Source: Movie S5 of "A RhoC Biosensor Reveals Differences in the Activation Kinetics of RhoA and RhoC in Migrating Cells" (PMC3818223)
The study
The authors build a fluorescent biosensor for the small GTPase RhoC and use it alongside an existing RhoA biosensor to compare where and when the two proteins are active in living mouse embryonic fibroblasts (MEFs), at the moving cell edge and during macropinocytosis (uptake of fluid into large vesicles).

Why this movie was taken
It is the RhoA example for macropinocytosis. A MEF expressing the single-chain RhoA FRET biosensor was plated on fibronectin-coated glass. Left panel: FRET/CFP emission ratio in pseudocolour; a higher ratio means more active RhoA. The colour bar runs from 1 (purple/black end) to 1.4 (red/white end). Right panel: corresponding DIC image of the same field, showing cell structure. 40X, 2x2 binning, one frame every 60 s, 30 frames; the printed clock runs from 00:00:00 to 00:29:00. Scale bar 10 µm.

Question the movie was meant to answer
Does RhoA activity change during macropinocytosis and, if so, where and when relative to what is seen in DIC?

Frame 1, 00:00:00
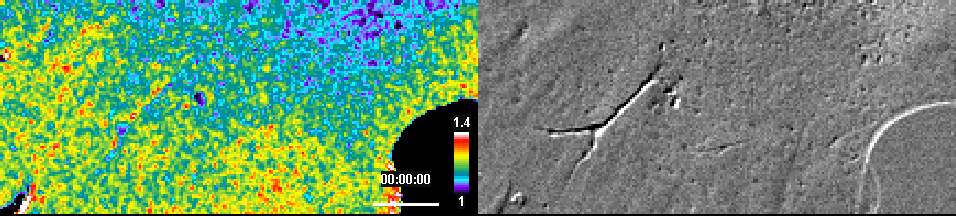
This is part of a thin, spread fibroblast gripping fibronectin, with its smooth, inward-curving margin bordering cell-free glass. RhoA in such cells cycles between an inactive GDP-bound and an active GTP-bound form, switched on by GEFs and off by GAPs. Active RhoA recruits effectors such as ROCK and the formin mDia, which drive myosin contraction and actin assembly. The biosensor's FRET/CFP ratio rises with its activation, so it reports the local balance of GEF and GAP action rather than the amount of protein. In macropinocytosis, known from other work, actin-driven ruffles fold over, fuse and trap fluid in large vesicles; the movie asks whether RhoA switches on at a particular step.

At the start, the cell already bears a branched, sharp-relief line away from its margin, with small bumps or pits at one end. It could be a surface crease, a narrow seam or a dorsal fold, and DIC alone cannot tell which. No large rounded macropinosome is evident in DIC. RhoA activity is graded and mostly intermediate, lower in one broad region and higher toward the opposite side and near parts of the margin. The line carries only scattered high and low pixels, and one pit-like spot beside it reads low, so there is no clear RhoA activation there yet. Isolated extremes at the thin margin may be ratio noise.

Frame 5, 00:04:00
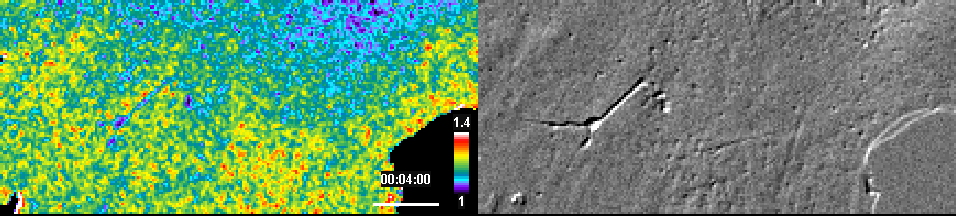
The fibroblast is now pushing its concave margin a micron or two into the bare glass, almost all of it in the last minute. DIC shows a second fine contour there by 4 min, probably a thin protruding or lifting sheet. Active RhoA becomes more concentrated in a band behind this edge, a micron or two deep, so edge noise alone is an unlikely explanation. In other fibroblasts, RhoA is active at advancing edges, where mDia could help assemble actin; this movie cannot identify the effector.

The interior branched line shortens gradually, mainly through loss of its lower branch and upper tip, while its junction persists and the pits at its end drift about 1.5 µm, away from the margin. Slow drift and gradual shortening suit a crease or seam carried by cortical flow better than a short-lived dorsal ruffle, though DIC cannot settle it. RhoA activity does not rise there: the ratio stays low at the junction and the nearby pit. No macropinosome has clearly formed; a blurred rounded body seen only at 2 min was too fleeting to identify as one.

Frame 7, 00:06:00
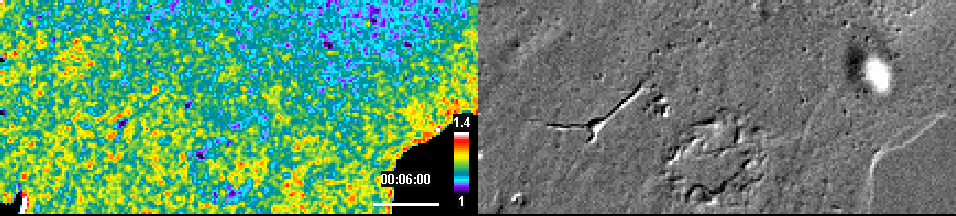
The fibroblast has started a burst of dorsal ruffling. Where there were only faint wrinkles at 4 min, its upper surface throws up a cluster of wavy crests by 5 min, and by 6 min they form an irregular ring about 15 µm across, resembling a circular dorsal ruffle. In other fibroblasts, Rac- and PI3K-driven Arp2/3 actin assembly builds such ruffles, which can close into macropinosomes. No closed vesicle is evident within the ring yet.

Active RhoA falls here: the area had an intermediate-to-high ratio, and by 6 min low patches roughly follow the crests. Local Rac-linked RhoGAP activity could explain this, though moving ruffles can distort the ratio; at 5 min the crests carried both high and low spots.

Meanwhile the concave margin keeps filling in, with a stronger band of active RhoA behind it, so RhoA regulation differs between edge and ruffle. The older branched line persists, still shortening and drifting about 1 µm farther from the margin. That makes it a slowly flowing crease or seam rather than part of this ruffling burst.

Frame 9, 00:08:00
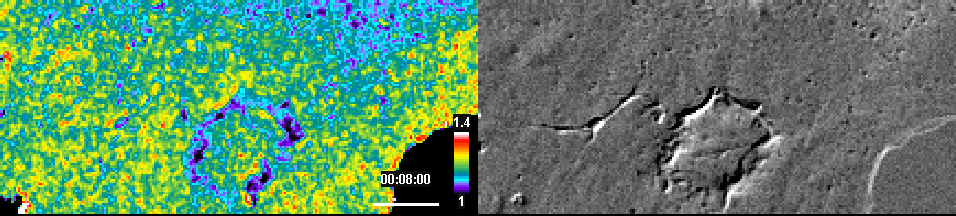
The fibroblast has organised its scattered crests into one nearly continuous circular dorsal ruffle. The rim joins up by 7 min and stands in sharper relief by 8 min, widening from about 15 to 18 µm around a smoother floor with a fine crease. Outward actin assembly along the rim, probably Arp2/3-driven, would explain this. The cup has not yet constricted, and no macropinosome has sealed.

RhoA inactivation now clearly matches the ruffle: a low-ratio arc at 7 min becomes an almost complete, deeper ring at 8 min, with a gap on the side nearest the margin. The floor and surroundings stay intermediate to high, so RhoA is lowered along the rim rather than across the whole cup. This weakens motion as the sole cause, though small high spots beside the rim could be motion artefacts. Low RhoA might locally reduce contractility, letting the ruffle extend.

The margin no longer clearly advances, yet its active RhoA band persists, so that signal does not simply track protrusion.

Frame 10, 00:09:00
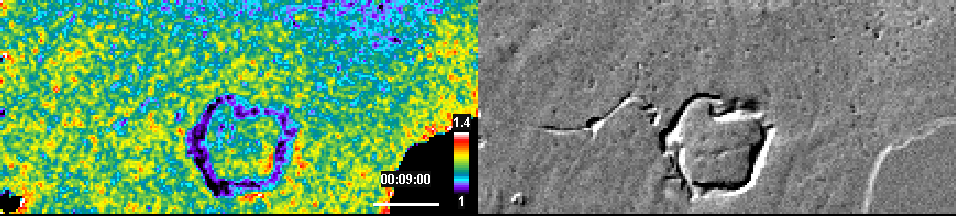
The circular dorsal ruffle has matured into one continuous wall. In a minute the ragged crests fuse into a smooth, steep, roughly polygonal rim, as if neighbouring actin-rich folds had merged and come under common tension. Overall widening has stopped: the ring is now about 15-17 µm across. The upper-left arc still bows outward by a micron or two while the lower side moves in by about 2 µm, so this is reshaping, perhaps the start of closure, rather than uniform constriction. The cup stays open around its creased floor, with an infolded stretch of rim at the top.

RhoA inactivation completes along with the wall. The low-ratio ring closes its earlier gap toward the margin and deepens to the bottom of the scale, especially on the left and lower arcs. Most of the floor remains intermediate. The old crease, also in sharp relief, shows only weak, patchy lowering, so surface relief alone does not explain the ring. Sustained GAP activity at the rim is plausible; no RhoA rise accompanies the inward movement yet.

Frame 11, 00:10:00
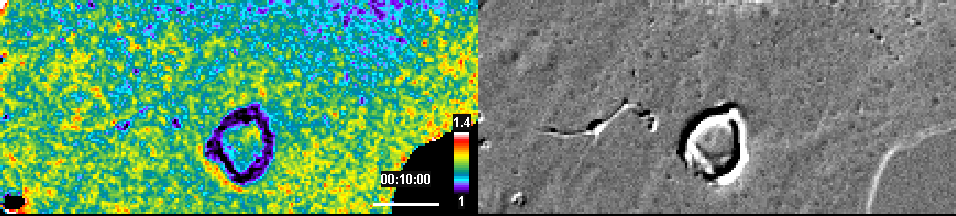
The circular dorsal ruffle has switched from reshaping to rapid closure. In one minute its wall draws in from about 16 by 15 µm to 10 by 12.5 µm, roughly halving the enclosed area. Both flanks and the infolded upper corner travel farthest, smoothing the polygon into a thicker oval. The creased floor is still visible inside, so the cup has narrowed, with no sign yet that a macropinosome has sealed.

RhoA inactivation travels with the wall: the low-ratio band contracts and broadens, while the surface it leaves behind returns to intermediate activity within a minute. RhoA is therefore probably being inactivated by something carried in the ruffle itself, with reactivation behind it. Closure proceeds without a detectable RhoA rise in the rim, which argues against locally activated RhoA contractility as its driver; inward actin assembly or membrane tension could do the work. A high-ratio fringe outside the lower-left wall may be rebound activation, or misregistration of a fast-moving edge.

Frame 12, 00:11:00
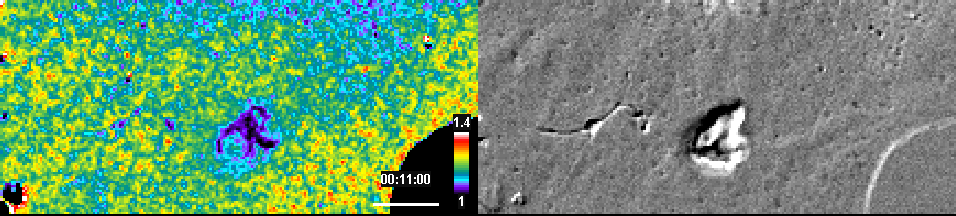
The circular dorsal ruffle has collapsed inward and its walls now meet over the cup. The outer footprint shrinks only modestly, to roughly 9 by 12 µm, but the open floor is gone. Folds from different sides press together along a branched seam, with a crescent-shaped lobe below it. The walls have evidently folded over and probably begun fusing, which would trap fluid, but DIC shows no distinct round vesicle, so I can't yet say a macropinosome has sealed.

Inactive RhoA follows this geometry. The low-ratio ring becomes a branched patch where the folds converge, while the lower lobe reads slightly higher, though still below its surroundings. RhoA therefore stays low through closure, with no local activation as the walls meet, although a pulse shorter than a minute could be missed. The vacated surface again returns to intermediate activity. The high fringe outside the lower-left wall has vanished, so it was not sustained rebound activation and may well have been misregistration.

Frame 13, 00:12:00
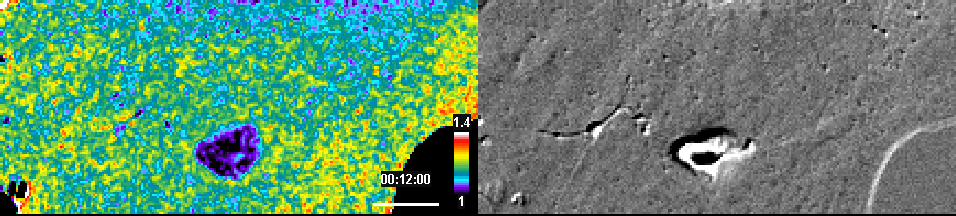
The collapsed ruffle compacts into a single thick-walled body around a narrow central cleft. Its upper folds withdraw, the branched seam disappears, and the mass moves about 3 µm away from the margin, leaving a thin tail on the near side. Now about 10 by 8 µm, it looks like folds consolidating around trapped or nearly trapped fluid. The cleft could be a forming macropinosome or the last opening of the cup; DIC cannot tell whether it has sealed.

RhoA inactivation deepens and spreads through nearly the whole body, including the lobe that read higher a minute ago, leaving only a small, less-low spot near one end of the cleft. This filled patch has no paired high fringe, so misregistration is unlikely to explain it. The inactivating machinery, probably a RhoGAP, is apparently still at work and concentrated as the folds merge. The vacated surface and the tail read intermediate, consistent with RhoA recovering where the ruffle has left. No activation accompanies this compaction.

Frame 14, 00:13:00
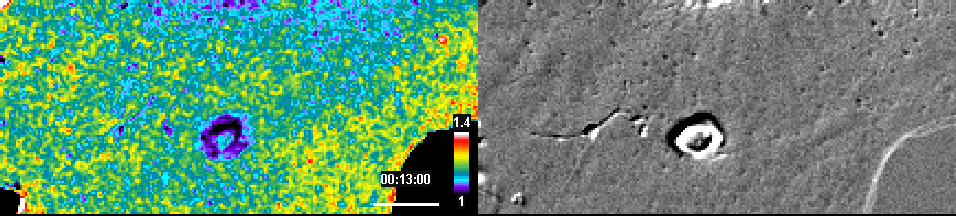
The collapsed ruffle has rounded up into a compact ring, about 9 by 7 µm, around an oval centre. Its irregular folds and tail have been drawn in, and the narrow cleft has become a broader, smooth-sided space. That shape suits a nascent macropinosome with its collar of ruffle material, rounding under membrane tension and fluid pressure. A nearly closed cup would look much the same, so sealing remains unproven.

RhoA inactivation shifts from a filled patch back to a ring. The centre rises to low-intermediate, while the wall stays low, deepest along its upper side and milder at its outer right and lower edges. Inactivation thus persists in the wall, perhaps starting to fade; the centre may be recovering, or ruffle material may simply have moved out of it. Nothing rises above the surroundings, so rounding shows no RhoA activation.

Far from the margin, another fold appears at the edge of view, near a low-RhoA patch. It may be a second ruffle, but too little is visible to say.

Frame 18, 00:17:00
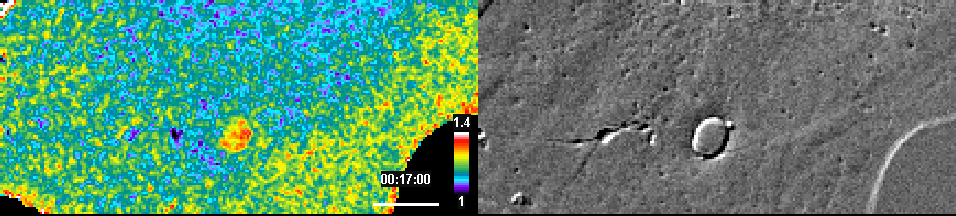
The ruffle has resolved into what looks like a sealed macropinosome, and RhoA there switches from inactive to active. Between 13 and 14 min the thick collar vanishes, leaving a smooth, thin-walled vesicle about 5 µm across with a bead of about 1 µm beside it. The ruffle actin has probably disassembled, although actin itself is unlabelled. The vesicle then enlarges slightly, to roughly 5.5 by 6.5 µm, and shifts about 1.5 µm, slightly toward the margin. The old crease moves the same way, having drifted from the margin until 14 min, so both are probably carried by cortical flow that has turned.

RhoA activity at the vesicle exceeds its surroundings by 14 min (ratio about 1.23 against 1.14), climbs to about 1.28 by 16 min, then stays high while the surroundings change little. Activation thus follows closure, in line with the RhoA burst reported after macropinosome closure in fibroblasts (PMC4179697), perhaps through GAP loss plus GEF recruitment. It might support actin or trafficking on the vesicle. The signal fills the disc, as membrane above and below would in projection, but fluid excluding the biosensor could bias the ratio.

The second ruffle also carries low RhoA until 15 min; both disappear by 16 min, strengthening the link between ruffling and inactivation.

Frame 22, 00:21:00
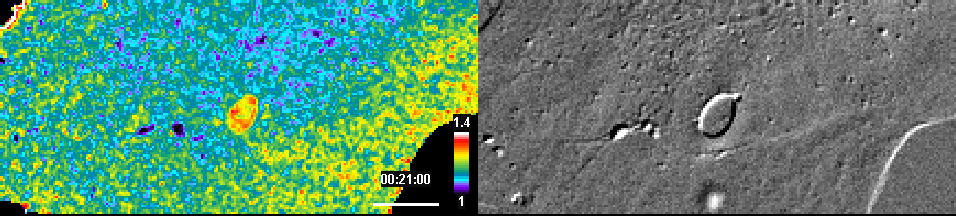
The macropinosome has entered a sustained RhoA-active phase while its shape and position change. Its ratio stays about 0.12 above the surrounding cytoplasm throughout, so activation has lasted at least 7 min and is no brief pulse at sealing. The high-RhoA patch moves and elongates with the vesicle, which suggests active RhoA is held on or around its membrane. At 21 min the outline reads slightly higher than the centre, as a membrane-associated pool would, but one noisy frame is weak evidence.

The vesicle stretches from an oval into a teardrop about 5 by 7-8 µm and travels roughly 3 µm, speeding up to more than 1 µm per minute after 19 min. The old crease moves the same way but by less than 1 µm, so shared cortical movement explains only part of the vesicle's motion. Motor pulling or local actomyosin force is possible. Small beads at its poles, one merging into the pointed end, could be tubules or small vesicles docking; DIC cannot distinguish them.

The concave margin holds still with its RhoA band intact. At the cell's far side another edge retracts into view by 20-21 min, edged by a thin rim of high RhoA. RhoA-driven contraction could pull that edge in, although ratios at a thin edge are less reliable.

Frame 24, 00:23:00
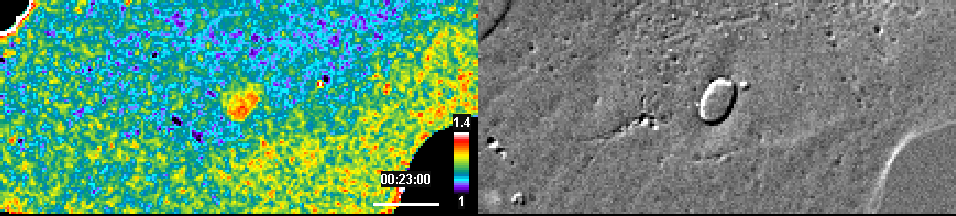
The RhoA-active phase has now lasted at least 9 min, while the macropinosome relaxes into a smoother compartment. Its teardrop tip withdraws by 23 min, leaving an oval about 5 by 7 µm with a small bead beside its former point. A bead has sat at this pole since the vesicle first appeared, so it is more likely a docked or tethered companion than a leftover of the withdrawn tip; neither fission nor fusion is resolved. Loss of the point suggests that a local pull has eased and membrane tension is rounding the vesicle. It also moves about 2 µm away from a nearby stationary seam, mostly before 22 min.

The high-RhoA patch follows it, but activity becomes uneven, with the leading end falling toward intermediate while the trailing portion stays high. This may be early local inactivation, though motion between exposures could also skew the ratio. The outline-over-centre pattern is only partial at 22 min and gone at 23 min, so it remains weak evidence for a membrane pool.

The old crease is breaking up: the largest bead, at its junction, disappears by 22 min, leaving a thin line and a few small beads.

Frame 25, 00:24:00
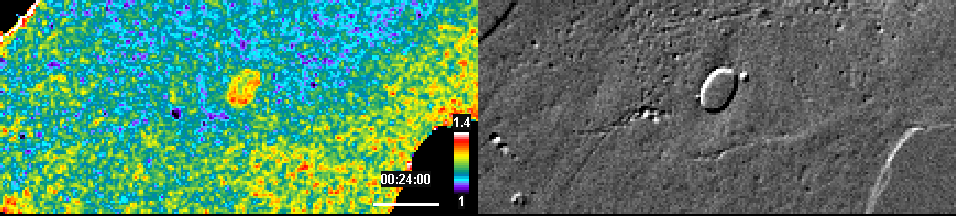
The macropinosome keeps its RhoA switched on, now for at least 10 min, while it travels about 2 µm further from the seam near the margin. The high-ratio patch moves with it and again fills the whole oval fairly evenly, including the end that had dropped toward intermediate a minute ago. I read that dip as possible early inactivation; its recovery makes motion between exposures or noise more likely. The outline is at places slightly higher than the centre, but too patchily to settle where active RhoA sits.

The vesicle holds its size, about 5 by 7 µm, so there is no sign of shrinkage or fusion with a large compartment. The bead at its former point stays attached or docked, which argues against a tubule remnant in rapid retraction. The old crease's beads shift about 1 µm the same way, so cortical or cytoplasmic flow may account for part of the vesicle's motion, with motor pulling possibly adding the rest.

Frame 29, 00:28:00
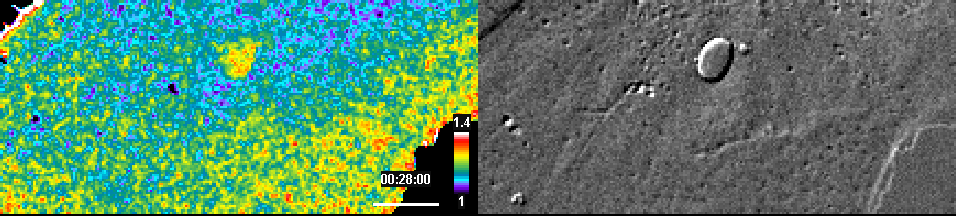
The macropinosome keeps its RhoA active for at least 14 min after apparent sealing, while cell flow carries it on. Its highest areas thin out at 27 and 28 min, but the surroundings fall by a similar amount, so the vesicle's excess over the cytoplasm holds at about 0.12. There is thus no good evidence of local GAP return or GEF loss; entry into a lower-RhoA region or sensor bleaching could explain the slight fall. At 28 min the patch is more ragged at its leading end, which DIC does not match, so motion between exposures may contribute.

The vesicle travels almost 5 µm in these 4 min, a steady 1 µm or so per minute, and rounds slightly without clear shrinkage. The old crease's beads move about 4 µm the same way while the seam nearer the margin hardly moves. Regional cortical or cytoplasmic flow therefore probably accounts for most of the motion. The neighbouring bead travels with it and now stands slightly apart, favouring a tethered or loosely docked vesicle over a fused one.

The concave margin stirs again: a second fine contour develops from 25 min and turns irregular as the edge gains on the glass, probably a small protruding or lifting sheet, with the active RhoA band still behind it. The cell's far edge, retracting until 25 min, starts to re-cover the glass by 27-28 min with its high-RhoA rim still in place.

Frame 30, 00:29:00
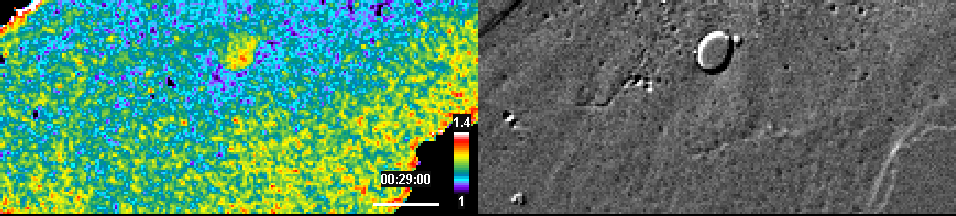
The macropinosome ends the movie with RhoA still active, at least 15 min after apparent sealing. It moves about 1 µm more along the same path, and the old crease's beads shift equally while the seam nearer the margin hardly moves. This continues the regional cortical or cytoplasmic flow that has carried the vesicle. The neighbouring bead travels along and sits close again, so it is probably tethered.

The high-RhoA patch follows the vesicle, but its leading end drops toward intermediate while the trailing side keeps a strong core. The same asymmetry appeared during the move at 23 min and then largely reversed, so motion between exposures could explain it. The whole patch is slightly lower, about 1.23, yet its surroundings are lower too, so its excess is unchanged. The vesicle rounds a little without clear shrinkage.

The double contour at the margin smooths out, with the active RhoA band still behind it. In this one event, RhoA is low in the ruffle through closure, then active on or around the macropinosome.

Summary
RhoA cycles between inactive GDP-bound and active GTP-bound forms under GEF and GAP control, so one fibroblast can hold different activities in different places. A band of active RhoA lay behind the concave margin whether the edge advanced (mostly 3-6 min) or held still. From 5-6 min the cell raised dorsal ruffles, which joined by 7-8 min into a circular ruffle and by 9 min into one steep wall. RhoA was inactivated along this rim (ratio about 1.07 against 1.19 around it) while the cup floor stayed mostly intermediate. The wall closed rapidly at 10-11 min, compacted at 12 and rounded at 13, with RhoA low in the ruffle material throughout. By 14 min the thick collar had gone, leaving an apparently sealed macropinosome about 5 µm across. Its RhoA activity rose over 14-16 min and stayed about 0.12 above its surroundings to 29 min. From 19 min it drifted at roughly 1 µm per minute, later together with an old surface crease, while the cell's far edge retracted into view with a high-RhoA rim. Rac-driven actin assembly probably builds the ruffle, but neither was imaged.

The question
Yes: RhoA activity changes at the structure seen in DIC, in two opposite phases. It falls along the ruffle as the crests organise (6-9 min) and remains low through closure and compaction (10-13 min). It rises on or around the vesicle once the thick collar has gone (14-16 min) and lasts to the end. The 9 and 12 min frames show the low phase; 16 and 29 min show the high phase. The late phase agrees with the RhoA burst reported after closure in fibroblasts (PMC4179697). In the paper's RhoC example the ruffle reads higher than its surroundings before closure, so ruffle geometry does not by itself force a low ratio. The answer is still partial. DIC cannot fix the moment of sealing, and one-minute sampling could miss brief pulses. Large vesicles in the RhoC movie show paired high and low patches and a masked centre, so bias over fluid-filled vesicles remains possible here. Function was not tested.

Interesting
1. The ruffle halved its enclosed area in a minute (9-10 min) without a detectable RhoA rise. Actin assembly or membrane tension may close it without locally activated RhoA; a published model of circular dorsal ruffles likewise needs no contractility for closure (PMC5481797). The timing is firm, the mechanism speculative. Image faster with actin and myosin markers, and inhibit ROCK or activate RhoA optogenetically at the rim.

2. A second fold far from the margin carried low RhoA from about 13 to 15 min, and both were gone by 16 min with no vesicle evident. Ruffling itself may lower RhoA, whether or not uptake follows. Confidence is low to moderate, since it was partly out of view. Score many failed and successful ruffles, use a non-responsive biosensor as control, and deplete candidate RhoGAPs.

3. The macropinosome kept active RhoA for about 15 min without clear shrinkage or local waning. RhoA might delay maturation or support vesicle actin, whereas regional flow probably explains most of its later movement, since the crease's beads travelled almost as far. The persistent signal is fairly secure, the roles are guesses. Combine fluid dextran, Rab5/Rab7 markers and acute RhoA inhibition after sealing.

